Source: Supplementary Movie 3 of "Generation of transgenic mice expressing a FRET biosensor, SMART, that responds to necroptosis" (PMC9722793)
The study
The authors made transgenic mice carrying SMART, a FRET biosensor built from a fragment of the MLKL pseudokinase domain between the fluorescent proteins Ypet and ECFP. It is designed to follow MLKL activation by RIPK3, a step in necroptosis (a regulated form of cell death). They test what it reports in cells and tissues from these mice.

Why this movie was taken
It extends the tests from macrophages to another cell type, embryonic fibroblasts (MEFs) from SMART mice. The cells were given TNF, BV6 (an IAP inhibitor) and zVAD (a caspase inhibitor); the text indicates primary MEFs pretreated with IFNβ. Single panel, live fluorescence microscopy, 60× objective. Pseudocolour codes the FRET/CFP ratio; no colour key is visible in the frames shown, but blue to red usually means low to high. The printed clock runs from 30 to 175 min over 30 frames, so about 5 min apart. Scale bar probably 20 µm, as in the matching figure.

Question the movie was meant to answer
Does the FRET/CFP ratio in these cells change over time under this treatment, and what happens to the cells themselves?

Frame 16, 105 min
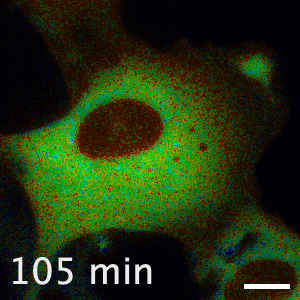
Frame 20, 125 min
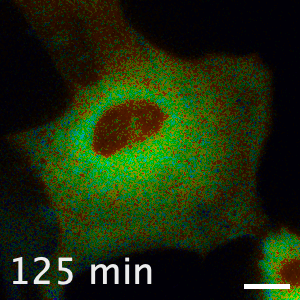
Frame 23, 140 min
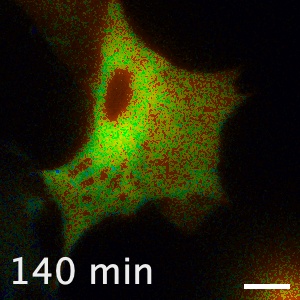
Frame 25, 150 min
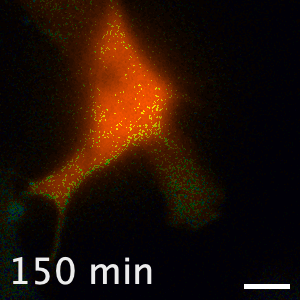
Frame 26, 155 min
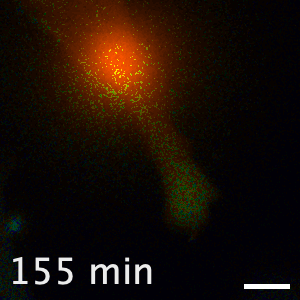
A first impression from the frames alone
Nuclear shrinkage and contraction begin before any clear SMART rise, in the same order in both cells. Seen: the smaller cell's nuclear outline shrinks by 115 min and its ratio is clearly high only at 130 min. In the large cell the nucleus flattens from 115 min, loses about a quarter of its outline by 125 min and about half by 130 min, while the ratio builds only from 135-140 min. Known: SMART is meant to follow the RIPK3-MLKL step. Inference: a mechanical or ionic change may start upstream of, or in parallel with, MLKL engagement at the level SMART detects. RIPK1/RIPK3 action on the cytoskeleton, early water loss, or simple rounding could do this. Alternatively the sensor lags, needing a threshold of active MLKL. Only two cells show the order, and shape can alter outline area without volume loss.

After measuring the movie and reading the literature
Nucleus shrinks before the necroptosis sensor clearly rises
In one of the two dying mouse fibroblasts in view, the visible outline of the nucleus shrank by more than half in the 10 to 15 minutes before the MLKL-activation sensor clearly rose; the second fibroblast and one macrophage do not show that order reliably, and the cause was not tested.

The question is whether a dying fibroblast changes its nucleus and shape before SMART, the sensor for MLKL engagement, visibly responds. The tests that would explain it (nuclear volume, MLKL-null cells, a myosin or ROCK inhibitor, raw channels) could not be run. What follows is timing in three cells.

In 1 of 2 fibroblasts, the large one, the nucleus does go first. Its outline varied between 3204 and 4116 px for the first 115 min, then fell to 3438 at 120, 2798 at 125 and 1750 at 130 min, a loss of 55%. At matched brightness the perinuclear ratio stayed at its earlier level through 130 min and rose at 135-140 min; with baseline drift counted, 140 is the first frame above all earlier ones. The lead is 10-15 min, and onset is 120-125 min rather than 115.

The wider claim fails. Ruffles stop early, but the footprint is only 5% smaller at 130 min and contracts strongly from 135 min, together with the ratio. In the smaller cell the nucleus shrinks between 110 and 115 min but is cut by the frame edge and scale bar. Its ratio creeps up at 115-120 min and jumps at 130. The creep may be stray light, so the order is unresolved.

It does not repeat in the one macrophage: the ratio leaves baseline by 195 min and nuclear area falls at 195-200 min. Its thin margins did retract earlier, by 155-165 min. In 2 of 2 trackable pyroptotic cells the nuclear outline shrinks while the ratio falls, by a rough measure, so shrinkage is not specific to necroptosis.

The cause is inferred. I favour a shape change, the nucleus becoming taller as tension is lost, plus a sensor that sees a late step. TNF/BV6/zVAD macrophages are known to detach and round before rupture, detachment rounding takes minutes, and SMART is reported to follow membrane translocation of oligomerised MLKL. Volume loss may add to it. One RIPK3-inhibited cell in Fig. 4e keeps its nucleus by eye; this fits RIPK3 dependence but one cell cannot establish it, and it cannot separate MLKL from other RIPK3 targets.

Fig. 4e prints the same large cell, with the nucleus small at 130 min and the first arrowhead at 140; the text read does not mention it, and Fig. 4f plots only maxima. The nearest opened paper, PMC6294780, times rounding against rupture. What is left as new is one cell's nuclear timing against an MLKL sensor.

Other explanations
1. Sensor lag or insensitivity: FOR, 8 hue bins, noisy pixels, sensor said to follow oligomerised MLKL, slight early rise in the small cell. AGAINST, the large-cell ring is flat or slightly low at 125-130 min. 60% as a contributor.
2. True nuclear volume loss: FOR, area falls 84% by 145 min, more than height alone would easily balance (inference); nuclei also shrink in pyroptosis. AGAINST, no z-stack. 40% as a contributor.
3. Focus, or cytoplasm covering the nucleus: FOR, edge steepness falls from 5.6 to 4.1-4.4 and light over the nucleus rises from 63 to 87 (115 to 130 min). AGAINST, outline areas agree within about 3% across smoothing scales at 130 min and the texture is sharp. 10% as main cause before 135 min; considerable at 145.
4. A step upstream of, or parallel to, MLKL: FOR, order in 1 fibroblast. AGAINST, macrophage shows ratio first or together; small cell unresolved; RIPK3 inhibition in Fig. 4e (1 cell, by eye) also blocks MLKL and so cannot separate the two. 10%.
5. Brightness-dependent hue: tested with matched pixels; the large-cell order survives. 5%.

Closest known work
PMC6294780 (opened, passages), the nearest: TNF/BV6/zVAD macrophages, as reported before for L929, detach and round up before Sytox uptake; nuclear rounding and condensation in pyroptosis come late, with rupture. Same: shape change before rupture in necroptosis, nuclear condensation in lytic death. Differs: timed against rupture, not an MLKL sensor; nuclear size measured for pyroptosis. LEFT AS NEW: in 1 fibroblast, nuclear outline timed against an MLKL sensor.
PMC6203740 (opened, passages): original SMART paper; times SMART against nuclear HMGB1 loss; no nuclear size in those passages.
PMC10165398 (opened, passages): detaching HeLa cells round within 15 min through ROCK and actin; no death.
PMC10390482 (abstract only): iPLA2-beta and nuclear shrinkage in caspase-independent death; heart, no MLKL timing.
PMC5752838 (opened, passages): review; nothing on this order.

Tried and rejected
Half-level thresholding of the nucleus leaked in most frames; replaced by radial edge tracking. A box-wide ratio for the small cell mixed in the large cell's edge and the nucleus; hand-drawn regions used instead. First macrophage segmentation took in the cell rim; the restricted one still touches the rim, and its onset shifts with threshold (195 or 200 min). Pyroptosis: the 'midtop' nucleus was lost after frame 4 and is ignored; the other two are found from ratio contrast, so their area loss is partly tied to fading contrast. Simple footprint retraction rejected as the cause at 130 min (-5% against -55%). The source figures are not in the sandbox, so Fig. 4e controls were judged by eye. Several literature searches returned nothing on point.

